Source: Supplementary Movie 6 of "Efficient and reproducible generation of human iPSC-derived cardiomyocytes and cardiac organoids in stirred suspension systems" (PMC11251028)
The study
The authors differentiate human induced pluripotent stem cells into cardiomyocytes in a stirred suspension bioreactor (bCMs) or in standard adherent monolayers (mCMs), and compare the structure and function of the resulting cells. One test is the engineered heart tissue (EHT): about 0.8 million cardiomyocytes cast in a fibrinogen gel held by flexible posts, whose deflection is used to calculate force.

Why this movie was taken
It shows one EHT cast from frozen and thawed control bCMs (WTC-Cas9 line, derived from WTC-11), after 29 days in culture. A companion movie shows an mCM EHT. The image is greyscale, with a single panel and no colour reporter described. EHTs were filmed from below in a stage-top incubator at 37 °C; no pacing is stated for this movie. The methods give 30 frames per second, but no clock is printed and the playback speed is not confirmed. Scale bar 1 mm (black, lower right).

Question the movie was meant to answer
Does the tissue move without pacing, and if so, how much, how often and with what time course?

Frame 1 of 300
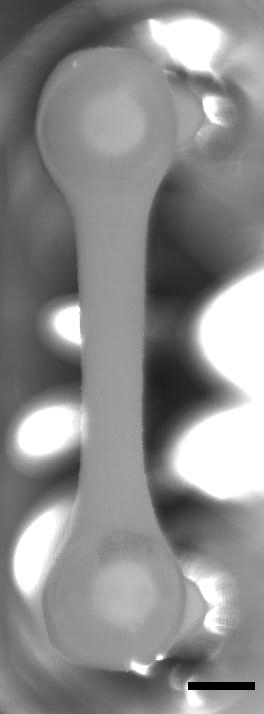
Cardiomyocytes that were made in suspension, frozen and thawed have assembled here into a miniature strip of heart muscle. Over 29 days, the cells and any accompanying stromal cells probably pulled on and remodelled the fibrin, compacting it into a continuous band about 1 mm wide that flares into a collar around each post, with post centres about 7 mm apart. This waisted shape suggests that tension runs lengthwise between the anchors, which in other EHTs helps align cells and myofibrils; neither cells nor sarcomeres are resolved here.

In a working EHT, an action potential spreads through gap junctions, calcium entry triggers further release from the sarcoplasmic reticulum, and calcium binding to troponin lets myosin shorten the sarcomeres. The strip then pulls the flexible posts together, and their elastic recoil re-stretches it as calcium is cleared. Isolated iPSC-derived cardiomyocytes often fire without pacing, and many have little inward-rectifier current to hold their resting potential steady (PMC4315032). That cannot be the whole cause in EHTs, because human EHTs with a resting potential near that of atrial and ventricular muscle still beat spontaneously (PMC5918194). Pacemaker current and calcium cycling in some of the cells are other possible drivers.

The test is whether these thawed cells still beat on their own as one coupled tissue. The strip is intact, smooth-edged and anchored at both ends, but one frame cannot distinguish diastole from contraction, so this post spacing is only a provisional reference.

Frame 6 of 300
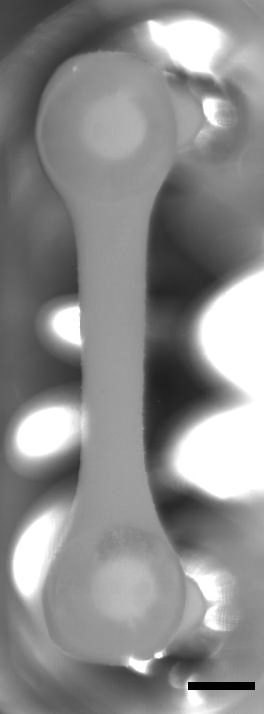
The strip contracts and then just starts to let go. Both post collars move inward while the surroundings stay put, which rules out stage drift, since drift would carry both ends the same way. Each end travels roughly 0.09 mm, so the posts close by about 0.18 mm, or 2.5% of their spacing in frame 1. Most of this happens by frame 3, and the tissue is shortest at frames 4–5. By frame 6 the posts have already reopened by about 0.05 mm, so relaxation has begun.

The pull is fastest at the very first step and slows from there, so frame 1 was probably already well into the upstroke rather than at rest. The deceleration probably reflects active force levelling off as calcium passes its peak, while the bending posts resist more and more. Cells shorten against a rising load here, so post travel reports force as well as shortening.

The speed fits an action potential triggering calcium release, with many cardiomyocytes recruiting myosin cross-bridges almost together. Inward movement of both posts does not itself prove synchrony, since a locally active region would also pull on both. If playback is real-time, the part of the pull seen here took about 0.1 s.

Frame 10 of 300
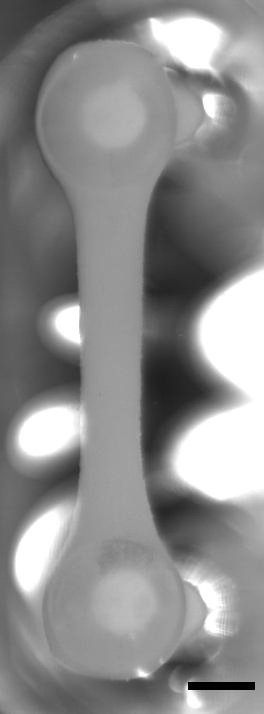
The strip relaxes: both posts spring outward, opening their spacing by about 0.36 mm since frame 6 and 0.41 mm since the peak (roughly 6%), to just over 7.3 mm. The waist narrows by about 3–5% as it is re-stretched, as expected for soft, nearly incompressible muscle being pulled lengthwise.

Lengthening gathers speed from frame 6, is fastest from 7 to 8, and is almost finished between 9 and 10. Underneath, SERCA and the sodium–calcium exchanger are probably clearing calcium, so troponin switches off, cross-bridges detach and the bent posts win. The slowing tail fits posts with little deflection left and passive tissue resisting stretch, though residual cross-bridges could also contribute.

The strip is now about 0.23 mm longer than in frame 1, which confirms that the movie opened with more than half of the pull already done. If playback is real-time, relaxation from the peak took about 0.17–0.2 s. One contraction and release does not yet establish a rhythm.

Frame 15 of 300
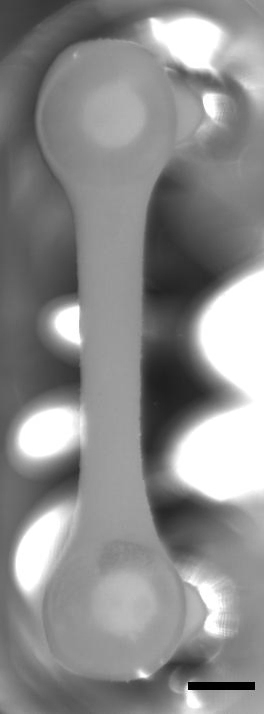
The strip is now at rest between beats. The posts settle outward by only a few hundredths of a millimetre more, mostly just after frame 10, and then hold near 7.3 mm, while the waist keeps its re-stretched width. This plateau is a better reference for diastolic length than frame 1.

The smooth end to relaxation, with no visible rebound or local twitch, suggests that cytosolic calcium has fallen low enough to leave few force-producing cross-bridges. The posts' remaining recoil then balances the passive tension of matrix and cells, so rest need not mean zero load. Electrically, the cells may be drifting slowly back toward threshold through pacemaker current or spontaneous calcium release, but mechanical stillness cannot show this.

The quiet also argues against a sustained contracture or disorderly, fibrillation-like activity. The pause has lasted at least 5 frames, about 0.17 s if playback is real-time, so the beat interval is still open.

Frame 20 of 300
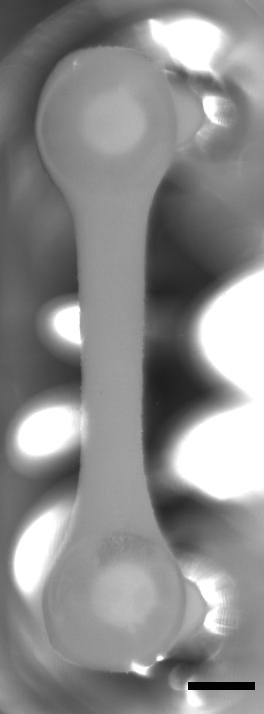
The strip fires a second time, so it beats repeatedly with no pacing stated. It stays at diastolic length through frame 17, barely stirs at 18, and then both collars travel clearly inward, faster into frame 20 than before. The posts have closed by roughly 0.23 mm, about 3% of resting spacing, and the waist thickens slightly as the muscle shortens. Shortening is still under way.

Pacemaker current or spontaneous calcium release probably carried some cells to threshold, and gap junctions recruited the rest. The abrupt pull after a still pause fits near-synchronous recruitment. Both ends set off within a fraction of a frame of each other, but that cannot show where the beat began, because local force would tug both posts and conduction along the strip could be too quick to resolve.

Shortening is now slightly less than in frame 1, also in mid-upstroke, putting the beat interval a little over 19 frames: about 0.64 s, or 93–94 beats per minute, if playback is real-time. One interval cannot establish regularity.

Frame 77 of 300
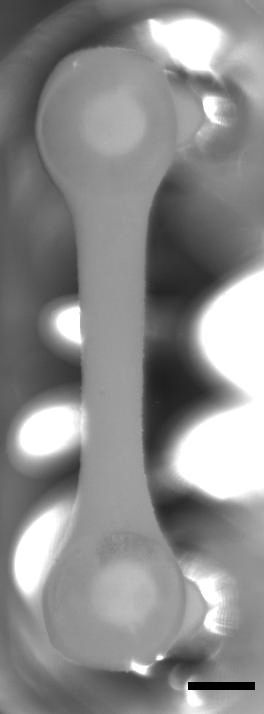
The strip keeps a spontaneous rhythm that is close to regular. It is in mid-upstroke at frames 20, 58 and 77, and the three intervals between 20 and 77 are about 18.9, 19.1 and 18.7 frames. If playback is real-time, the rate is about 95 beats per minute. This suggests one dominant pacing site with reliable coupling, but post motion cannot locate it.

Frame 20 was only about halfway through its stroke. From the same stage at frame 58, the posts close further by frame 60, stay near closure through 63, reopen quickly across 64–66, and rest until about 74. Each full stroke is about 0.44 mm, or 6% of resting spacing, so calcium stores probably refill and release similarly each beat. Each twitch lasts about 6.8 frames at half height, so the small differences in interval lie in the pause between twitches. That is where a pacemaker would set the timing, with the contractile response itself unchanged.

The strip regains the same diastolic length every time, so there is no sign of incomplete relaxation, slippage on the posts or beat-to-beat alternation.

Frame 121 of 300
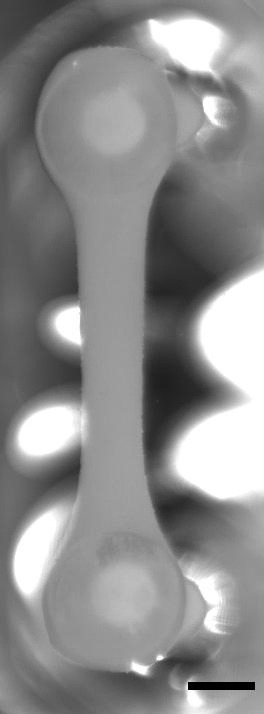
The strip keeps the same spontaneous rhythm, with no sign of fatigue. Frames 77 and 121 show nearly equal post spacing at opposite phases: the muscle was shortening at 77, but is being re-stretched at 121. It reached this same point of relaxation near frame 102, and the mid-upstroke stage seen at 77 recurs close to frames 96 and 115, so both beats took about 18.8 frames.

Within the latest beat, the posts rest near 7.35 mm through frame 112, are closing by 114, stay near closure across 117–119 and reopen by 121. The stroke is still about 0.44 mm, every beat is within about 1% of the others, and the collars return without slipping on the posts. Pacemaker timing, calcium-store refilling and ATP supply are therefore probably all keeping pace with this workload. The strip is mechanically active for over half of each cycle, leaving roughly 7–8 frames of rest, about 0.25 s if playback is real-time.

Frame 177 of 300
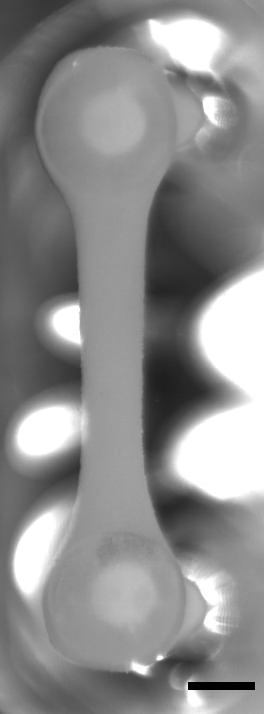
The strip sustains its self-paced beat with no visible fatigue, and it now fires very slightly faster than at the start. Frames 121 and 177 catch it at nearly the same stage of relaxation. Three beats across those 56 frames give a mean interval near 18.7 frames, against about 19.1 for the first three beats of the movie. That is a shortening of about 2%, from roughly 94 to 96 beats per minute if playback is real-time.

The twitch has not changed: it still lasts about 6.8 frames at half height, with a stroke of 0.44 mm. Only the pause has shortened, by about 0.4 frame, so the likely change is a slightly earlier arrival at threshold in the pacing cells rather than faster contraction or relaxation. A drifting camera speed would have shortened the twitch as well.

In the latest full beat the posts finish reopening just after frame 160, rest through 168, are closing by 170, are shortest at 173–175, and are again halfway open at 177. The turnaround at short length is rounded, with no sustained hold. The collars keep their position around the posts, so fibrin and cell–matrix attachments are bearing repeated loading without visible creep. Stroke size cannot reveal whether every cardiomyocyte contributes.

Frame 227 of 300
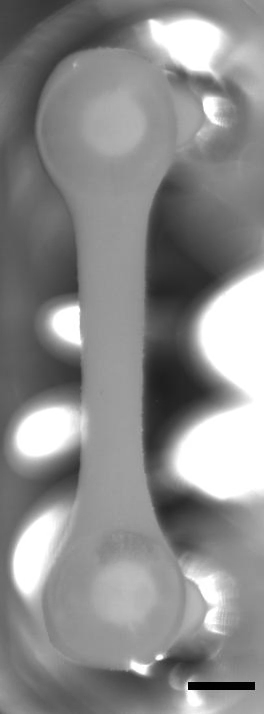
The strip keeps beating at the same rate and stroke, so its self-paced rhythm looks regular over a longer stretch. Frame 177 caught it re-lengthening, whereas 227 catches it shortening again. Matching upstrokes at 77 and 227 span eight beats, a mean of just over 18.7 frames (96 beats per minute if playback is real-time). The strip is slightly further into its upstroke at 227 than at 208, as expected for an interval just under 19 frames.

In the latest cycle the posts are near full closure by 210, stay close through 213, reopen mostly by 217, rest until about 224, then pull in again. The stroke is still about 0.44 mm (6%) and diastolic length returns, so calcium release and removal probably balance each beat.

Such steady firing suggests retained immature automaticity: healthy adult ventricular muscle normally stays quiet until stimulated. Regularity alone cannot exclude unreported pacing.

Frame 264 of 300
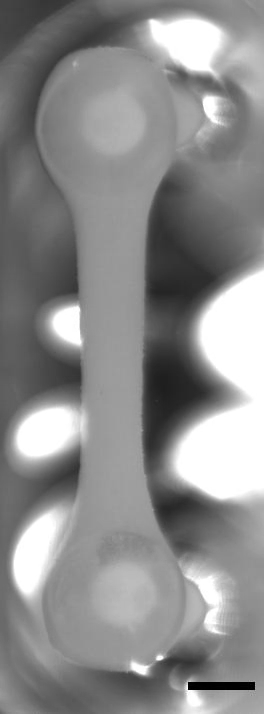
The strip holds the same self-paced rhythm and stroke, so the tissue is in a stable working state rather than slowly running down. Frame 264 again catches it in mid-upstroke, very slightly less shortened than at 227, as expected because 37 frames is just short of two beats. Matching upstrokes from frame 20 to 264 span 13 beats, still near 96 per minute if playback is real-time.

In the latest cycle the posts are closing at 245, stay close from 247 to 250, are about half reopened at 252 and nearly fully so by 255. They rest through 261, then pull in again. No extra twitch interrupts the rest or the falling limb; in the last frames before firing, the posts hold still to within about 0.005 mm. Large, coordinated after-contractions, which in drug-treated rat EHTs depend on ryanodine receptors and the sodium–calcium exchanger (PMC4160570), are therefore unlikely here, though small local calcium releases could go unseen.

A darker patch beside one post travels with it and keeps its place, consistent with a firmly held collar. Stable output supports balanced calcium cycling but does not show how mature the cells are.

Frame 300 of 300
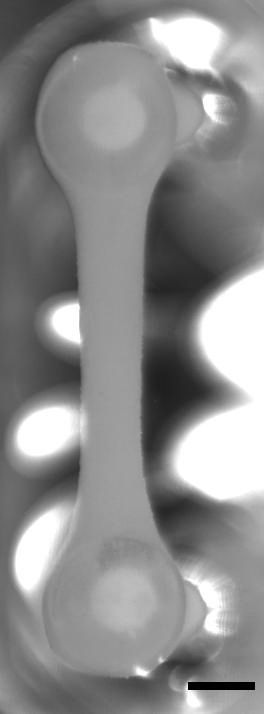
The strip closes the recording still beating on its own and now just entering another contraction. The collars have closed by only about 0.09 mm at frame 300, slightly further than at the matching stage in frame 281, so this beat took just under 19 frames. It is less shortened than at 264, as expected when 36 frames fall short of two 18.7-frame beats.

Within this cycle the posts close quickly through 283, are near full closure from 285 to 287, largely reopen by 291, and rest from about 293 to 298. The stroke and resting length remain unchanged.

The thawed cardiomyocytes have thus kept enough pacemaking, coupling and calcium cycling to run as one tissue: 16 contractions reach their peak in the movie and a seventeenth has begun, each shortening about 6%, at about 96 per minute if playback is real-time. Calcium removal probably completes within each pause. Absolute force needs the post stiffness, and post motion cannot show calcium, sarcomere organisation or how many cells contribute.

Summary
Cardiomyocytes and fibrin form one strip of heart muscle between two flexible posts. Calcium-driven cross-bridge cycling, inferred here, shortens the strip and bends the posts, whose recoil and falling calcium re-lengthen it. The movie opens mid-contraction, with more than half of the pull already done. The tissue peaks at frames 4–5, relaxes by frame 10, rests at about 7.35 mm (frame 15), then fires again from frames 18–19. Across the whole movie there are 16 contractions, with peaks near frames 4, 24, 43 and so on to 286, and a seventeenth begins at frame 300. The first three intervals average about 19.1 frames; the other twelve average 18.7 and vary by less than 1%. No beat is missed, added or weaker than the rest by more than about 1%, and the resting position does not drift. Pacemaking, excitation and calcium handling are therefore probably stable over this recording, which would last 10 s in real time.

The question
The movie answers this partly. The tissue clearly moves repeatedly, closing the posts by about 0.44 mm (6%) per beat, most easily seen by comparing rest at frame 15 with the peak at 248–249. Each beat takes about 5–6 frames to shorten, stays within a tenth of its peak for about 3, re-lengthens over 5–6 and rests for 7–8. The peaks are rounded, so a calcium plateau is only a guess. The rate, about 96 per minute at 30 frames per second, depends on real-time playback. A companion tissue said to be paced at 4 Hz repeats every 7.85 frames in its own movie, about 31 frames per second, which makes near-real-time playback plausible here but does not prove it. Spontaneity rests on no pacing being stated, with slight support from the uneven first intervals. Force is not shown. The companion mCM tissue closes its posts by only about 0.07 mm, roughly every 26 frames, but one tissue of each kind cannot establish a difference.

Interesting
1. The interval shortens by about 2% after the first three beats, while the twitch keeps the same duration and size. Only the pause shortens. One dominant pacemaker site probably entrains the strip and reaches threshold slightly sooner; a fixed-rate stimulator would not be expected to do this. I am confident of the timing, but not its source. Voltage or calcium mapping could locate the origin; ivabradine or ryanodine-receptor block could separate membrane pacemaking from calcium release.

2. The strip regains its full resting length before every beat. Calcium removal probably has some reserve at this rate, although post recoil could hide slow relaxation. I am fairly sure of the mechanical recovery and unsure of the mechanism. Pacing progressively faster with calcium imaging, with and without SERCA inhibition, would test it.

3. A darker patch on the inner side of one post's collar moves with the tissue on every beat. It could be denser cells, thicker matrix or a poorly surviving region where stress concentrates. I am sure that it moves with the collar, but its composition is a guess. Sectioning with troponin, collagen and cell-death stains, plus local strain mapping, would tell these apart.

